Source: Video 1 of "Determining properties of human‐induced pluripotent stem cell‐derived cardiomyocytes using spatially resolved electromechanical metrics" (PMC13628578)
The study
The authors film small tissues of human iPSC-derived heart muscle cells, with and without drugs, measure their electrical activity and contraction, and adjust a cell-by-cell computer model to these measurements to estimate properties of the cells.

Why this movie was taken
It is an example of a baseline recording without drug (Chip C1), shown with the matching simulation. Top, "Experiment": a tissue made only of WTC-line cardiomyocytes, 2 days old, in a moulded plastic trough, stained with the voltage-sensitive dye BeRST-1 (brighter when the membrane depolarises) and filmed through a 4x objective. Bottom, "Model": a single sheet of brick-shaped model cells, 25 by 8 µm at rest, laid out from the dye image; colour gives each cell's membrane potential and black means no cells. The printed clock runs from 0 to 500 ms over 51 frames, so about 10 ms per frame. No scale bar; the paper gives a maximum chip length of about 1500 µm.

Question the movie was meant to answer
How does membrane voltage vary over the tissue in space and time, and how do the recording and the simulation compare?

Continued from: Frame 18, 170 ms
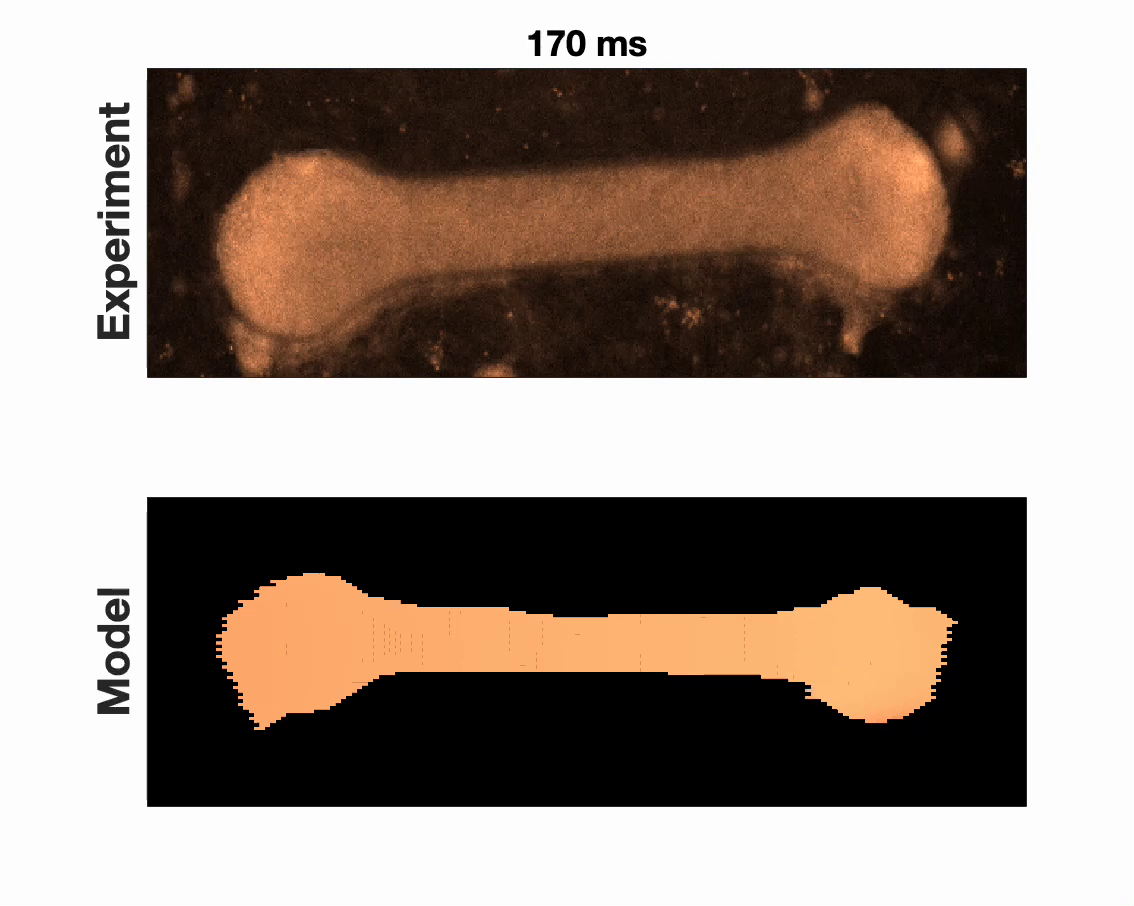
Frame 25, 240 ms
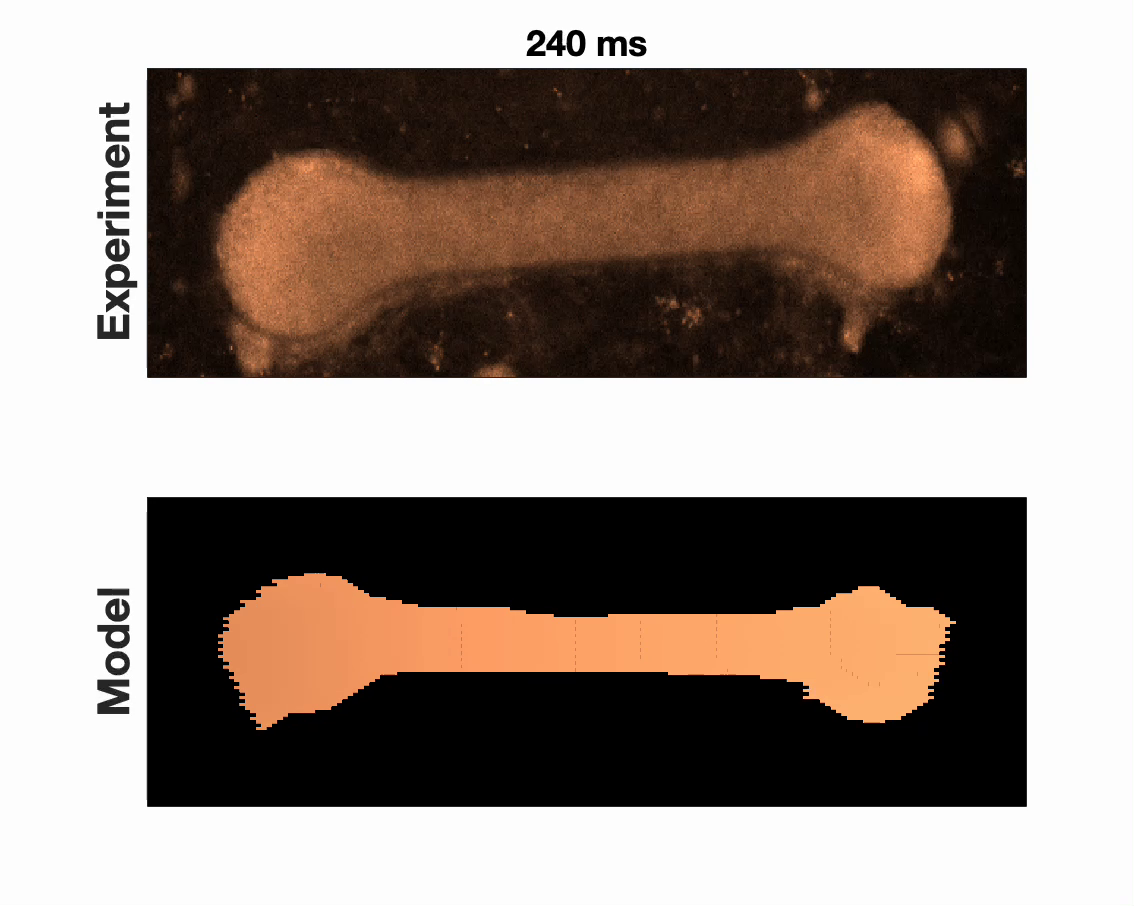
The simulated tissue is now repolarising in the order it fired. The starting knob falls slowly until about 220 ms and then faster, and its outer end is now clearly lowest, about half recovered some 180 ms after its upstroke. The far knob, activated roughly 110 ms later, has dropped only a little from its peak. Each cell probably runs a similar time course, with waning Ca²⁺ current giving way to delayed-rectifier K⁺ currents, while coupling smooths the gradient. Both model ends have drawn in by about 5 µm, so the model tissue shortens.

The living tissue, by contrast, still holds an even plateau: since 180 ms the BeRST-1 balance between its ends has not shifted, so the starting knob is not yet recovering faster than the far one. Contraction has reached the far knob. Its outer margin and the neighbouring cluster began moving outward at 180 ms, 10–20 ms after that knob fired, and now sit about 5 µm out, while the starting knob stays at about 13 µm. The two ends of the shaft have drawn a few micrometres towards each other. The outward knob movement is therefore part of contraction, not relaxation from an earlier beat; perhaps the contracting knobs flatten and spread.

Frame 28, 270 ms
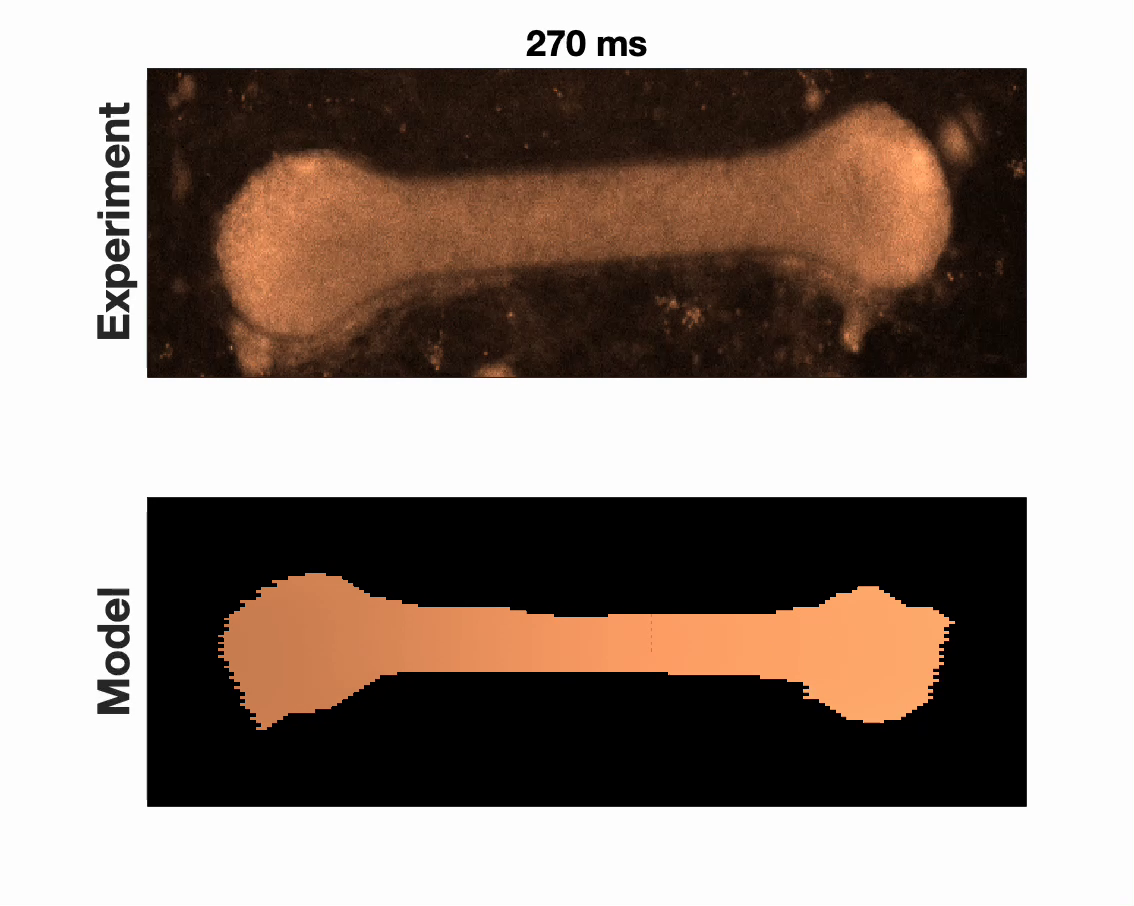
The simulated tissue is repolarising faster, still in the order it fired. Cells in the starting knob drop clearly in each 10 ms step, and the decline now reaches about mid-shaft, while the far knob has lost only part of its potential. The level at the knob's outer end at 240 ms now lies roughly a third of the way along the tissue, a distance the upstroke took about 35 ms to cover. Recovery therefore travels about as fast as activation did, suggesting similar action potential durations along the strip. Unlike the upstroke, it has no sharp front, because each cell falls over many tens of milliseconds, probably as K⁺ currents increasingly outweigh waning Ca²⁺ current. The steeper voltage difference should also drive gap-junction current from the far end towards the starting knob, slightly slowing its recovery. The model's ends have drawn in about 2 µm more.

The living tissue is only now leaving its plateau. BeRST-1 begins to dip by a percent or two in the neck of the starting knob and the first part of the shaft relative to the far end. Its knobs hold their outward positions, so contraction is sustained. At this stage the living cells hold depolarisation longer than their model counterparts.

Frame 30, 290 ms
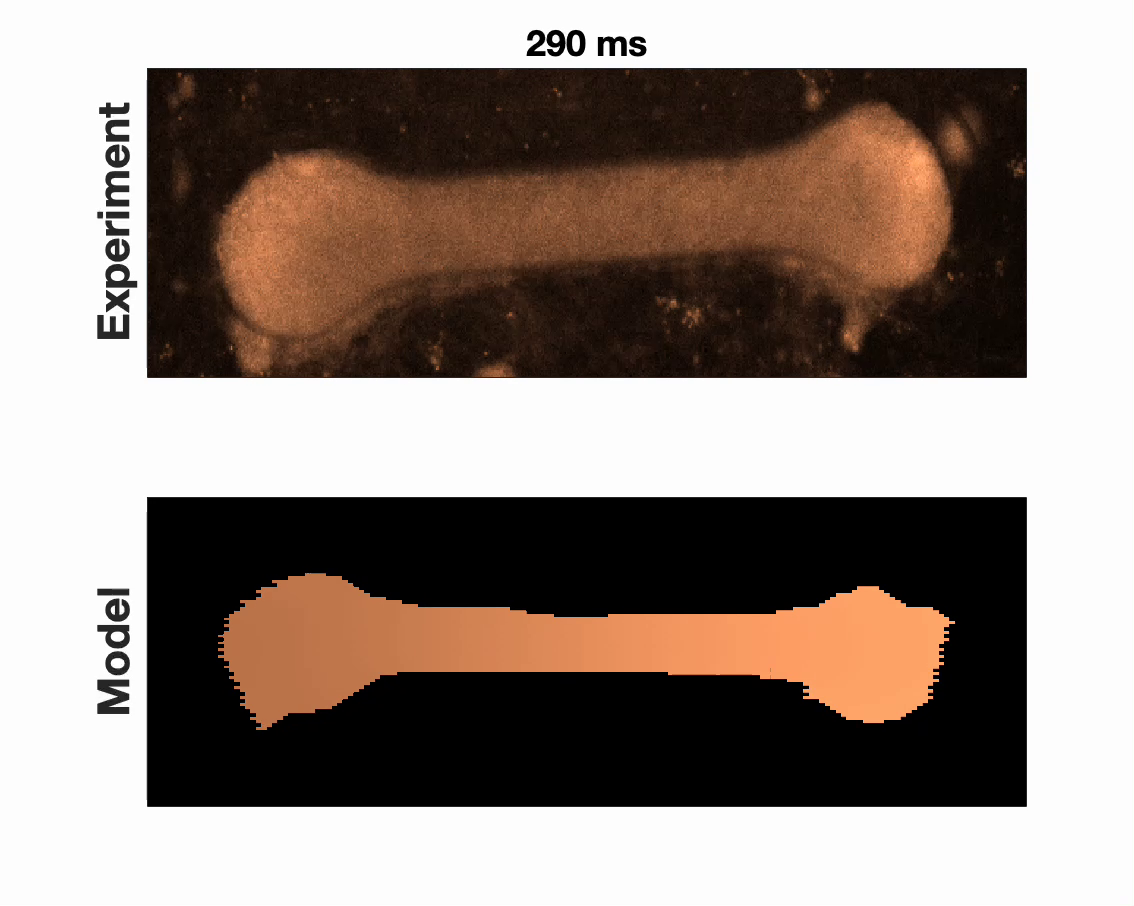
The simulated tissue keeps repolarising from the starting knob towards the far end, and the decline now reaches well past mid-shaft. The edge of the most depolarised region has retreated by roughly a fifth of the tissue in 20 ms, close to the activation speed, so action potential durations look similar along the strip. Starting-knob cells fall again in each 10 ms step but still have no flat resting level, about 230 ms after their upstroke. Their potential is nearly uniform across the outer knob, as expected if the stimulus zone fired together and coupling evens out what remains. The far knob is still on a slowly sloping plateau, where Ca²⁺ current probably still nearly balances K⁺ current. The model's outline is unchanged.

The living tissue is now clearly repolarising from the same end. BeRST-1 in the starting knob has lost about a third of its step relative to the far knob, and the first part of the shaft slightly more, so the neck may recover a few milliseconds before the knob. The model's starting knob is already more than four-fifths recovered, so the living cells are later but falling faster. Neither living knob has moved back yet, so mechanical relaxation lags repolarisation.

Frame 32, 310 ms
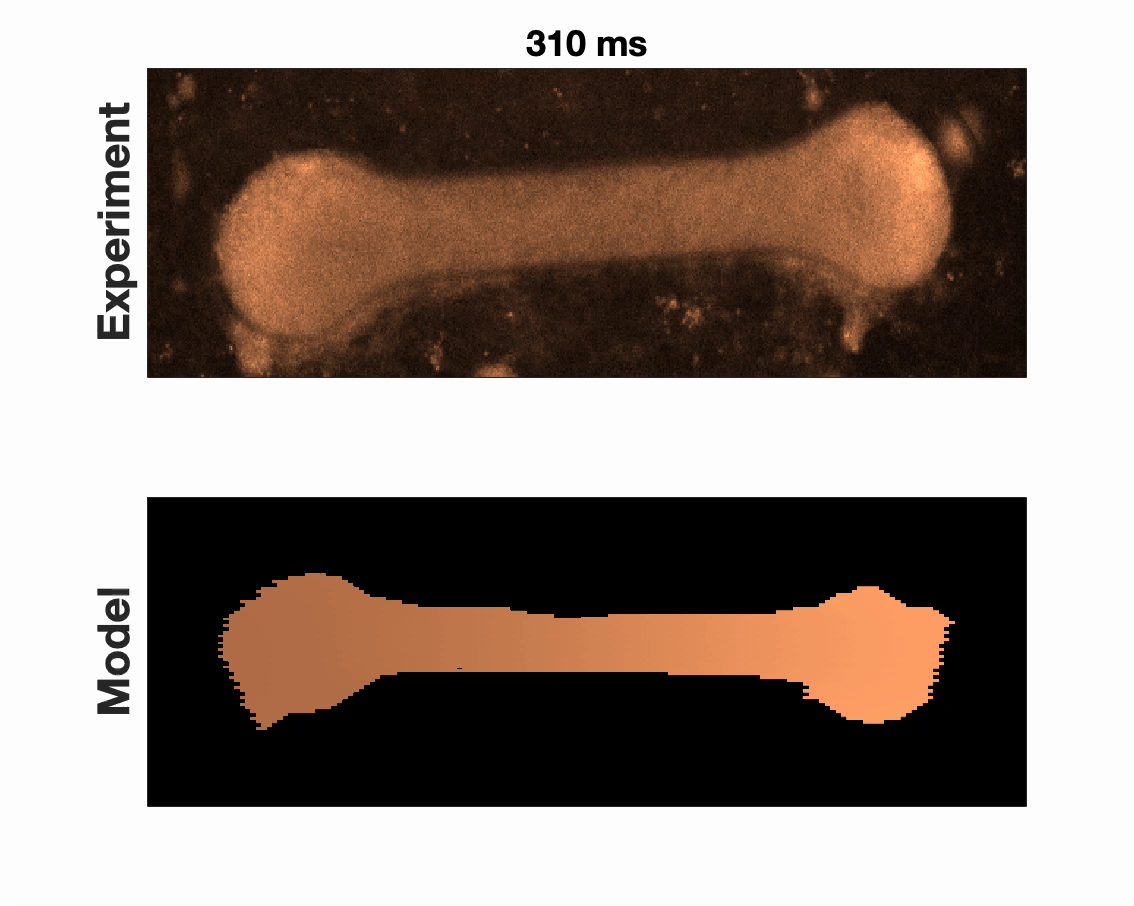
The simulated tissue continues to repolarise in firing order, and the strongest voltage gradient now lies in the shaft, reaching the mouth of the far knob. Starting-knob cells keep falling, about 250 ms after their upstroke, and the potential they held at 290 ms now appears at the beginning of the shaft, so the recovery pattern is still moving along the strip. Mid-shaft cells, which fired some 50 ms later, are dropping clearly, probably because delayed-rectifier K⁺ current now exceeds their dwindling Ca²⁺ current. The far knob remains strongly depolarised. The shallower gradient behind the mid-shaft may mean that late repolarisation slows as the K⁺ driving force shrinks, although the knob's near-simultaneous firing also flattens it. The model's outline stays fixed.

The living tissue shows the same directional recovery. BeRST-1 has dropped through most of its step in the starting knob within about 30 ms, and the boundary between recovered and still depolarised muscle lies about three-fifths of the way along. The far knob stays bright by comparison. The boundary trails the model's half-recovered level, but recovery at each place is more abrupt. Both knobs still hold their outward positions.

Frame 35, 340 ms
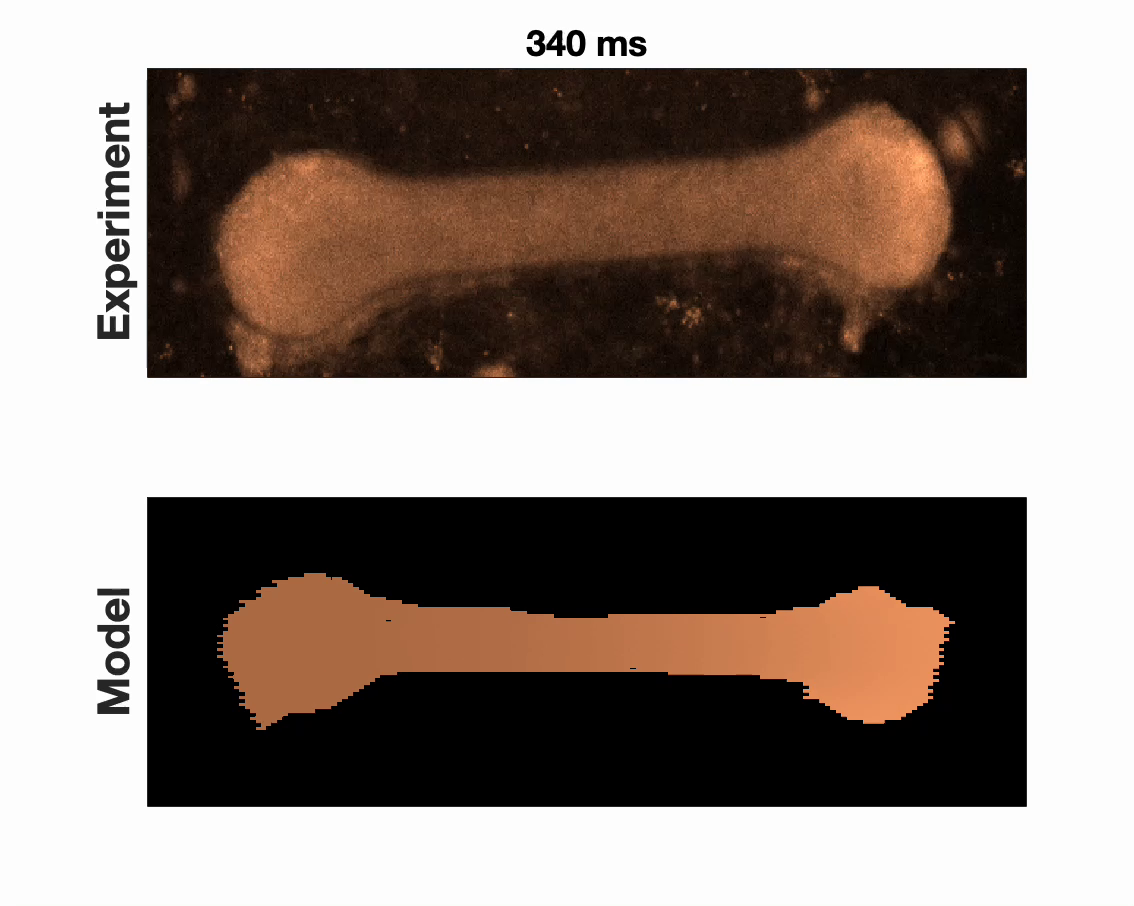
The simulated tissue is in late repolarisation: the far knob has now left its plateau and drops in each 10 ms step, about 170–180 ms after its upstroke. The starting knob fell to a similar level after a similar delay, so action potential duration still looks alike at both ends. Within the far knob, cells near the lower margin stay slightly more depolarised than those at the centre, as expected because they fired last, though coupling smooths the difference. The starting knob has stopped changing and is nearly uniform into the adjoining shaft, about 280 ms after firing. Inward and outward currents there are probably approaching balance near rest. The model's outline barely relaxes.

The living starting knob and most of the shaft have repolarised too, but the far knob still holds its plateau. BeRST-1 there stays about 15% brighter than in the recovered muscle, the full size of the upstroke, whereas the model's far knob has already lost about half its potential. The boundary sits at the mouth of that knob. The overall dimming shared with the surroundings does not affect this contrast. The starting knob's margin has begun to move back inward, the first relaxation, some 40–50 ms after its cells passed half repolarisation.

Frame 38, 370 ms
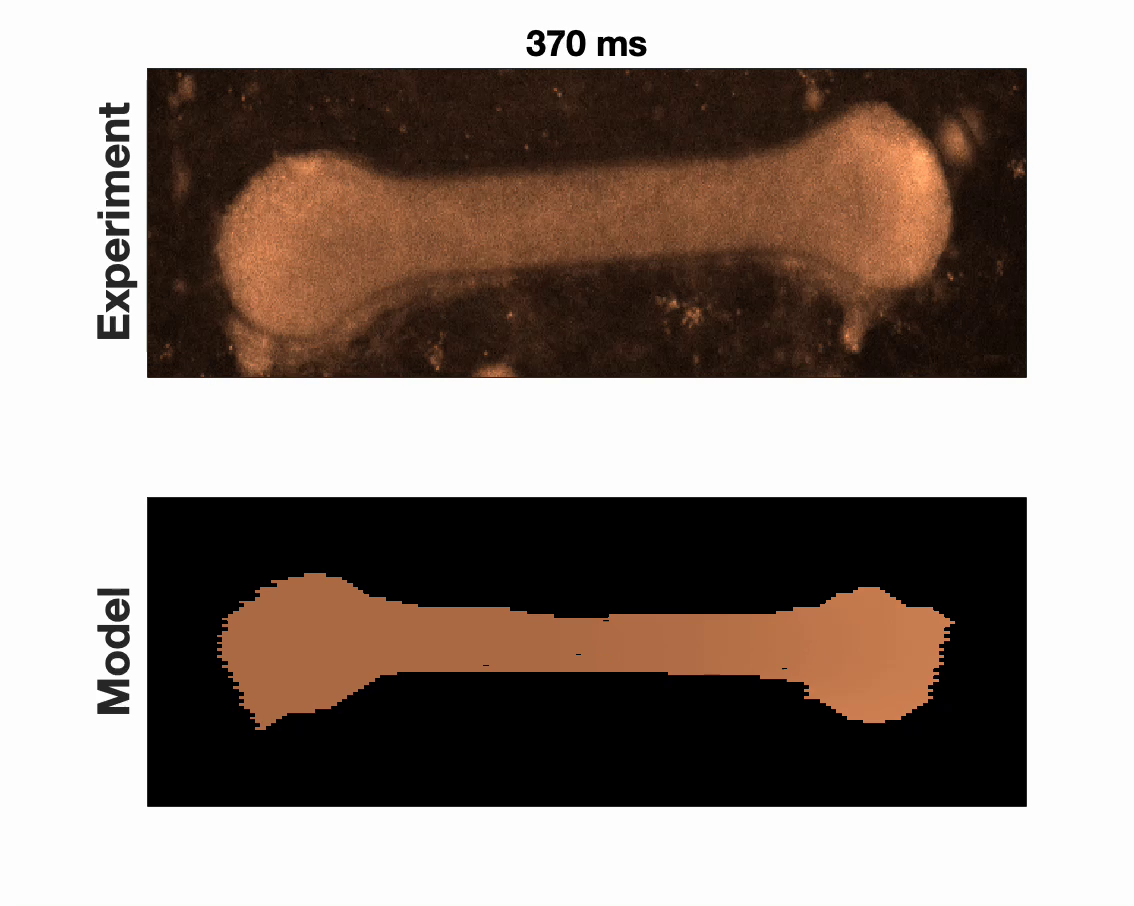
The simulated tissue is completing its recovery from the starting knob outward: cells from that knob to just past mid-shaft now share a nearly uniform, low potential, and the remaining gradient is confined to the rest of the shaft and the far knob. The edge of this flat region has advanced by roughly a quarter of the tissue in 30 ms, close to the activation speed, so even the last phase of repolarisation follows firing order. Far-knob cells drop in every 10 ms step, probably because K⁺ current clearly exceeds what remains of their Ca²⁺ current, and their lower margin still lags slightly. The starting knob hardly changes while the far knob falls substantially, so current from that distant end probably held it up less than I suggested at 270 ms. The model's outline barely relaxes.

The living far knob is now repolarising as well: its BeRST-1 excess over the recovered shaft and starting knob has fallen to about half, roughly 210 ms after it fired. The starting knob keeps relaxing, its margin having come back from about 13 to 8 µm, while the far knob still holds its full 5 µm outward shift. Mid-shaft tissue has moved back and slightly past its rest position towards the far knob, as expected when only that end is still contracted.

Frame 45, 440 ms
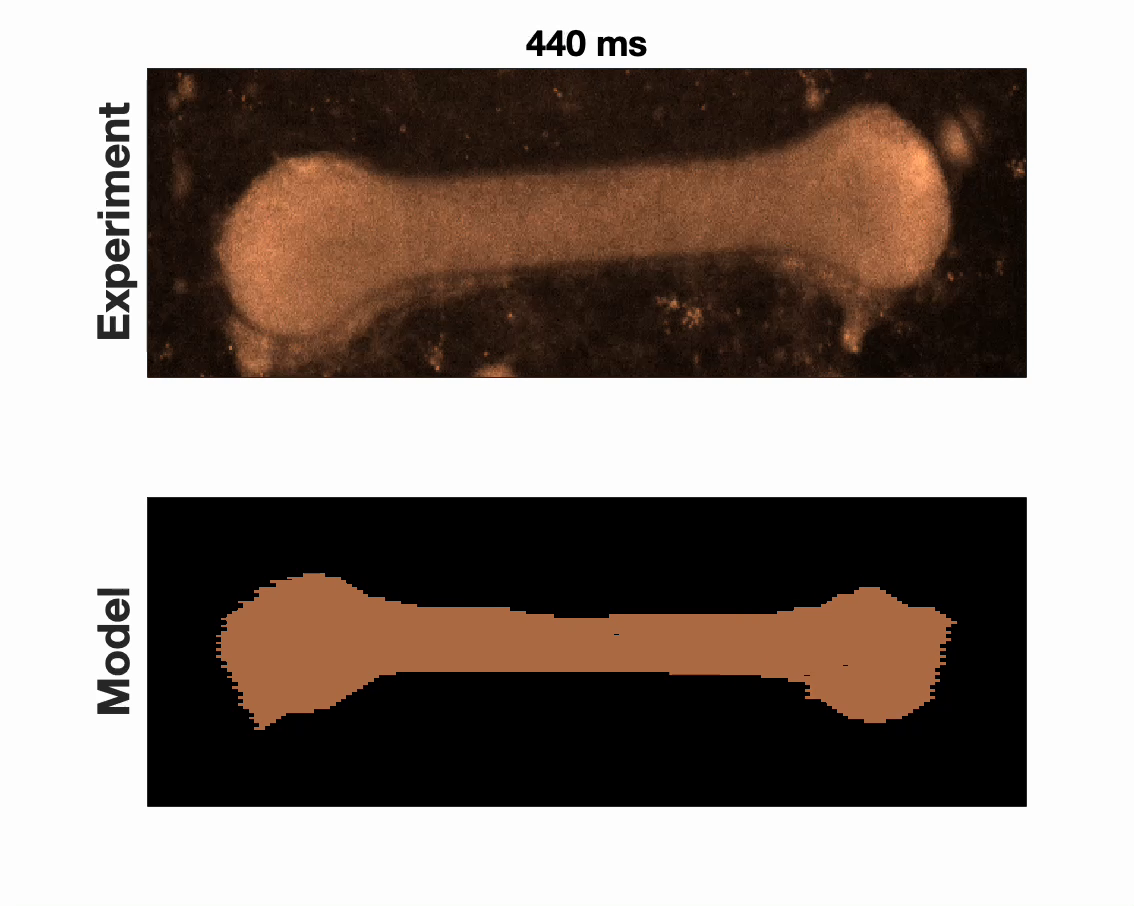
The simulated tissue has finished repolarising, and its cells again share one nearly uniform potential, so almost no gap-junction current should flow between them. The remaining gradient shrank into the far knob and faded by about 420–430 ms, with the outer and lower cells, the last to fire, also last to recover. That knob took roughly 260–270 ms from upstroke to flat potential, close to the starting knob's 280 ms. Voltage thus varied over the strip mainly through activation delay, not action potential duration. No model cell drifts towards a new upstroke. The model's ends have moved out by about 3 µm since 370 ms, as expected if Ca²⁺ is being cleared and the cells relax.

The living tissue has also recovered throughout: BeRST-1 in the far knob came level with the rest by about 390–400 ms, somewhat before the model's last cells. Its movement is relaxation in firing order. The starting knob's margin is nearly back, within about 3 µm of rest, and the far knob has started to move inward only in the last 20 ms or so, some 50 ms after passing half repolarisation. Each end thus relaxes after its own electrical recovery.

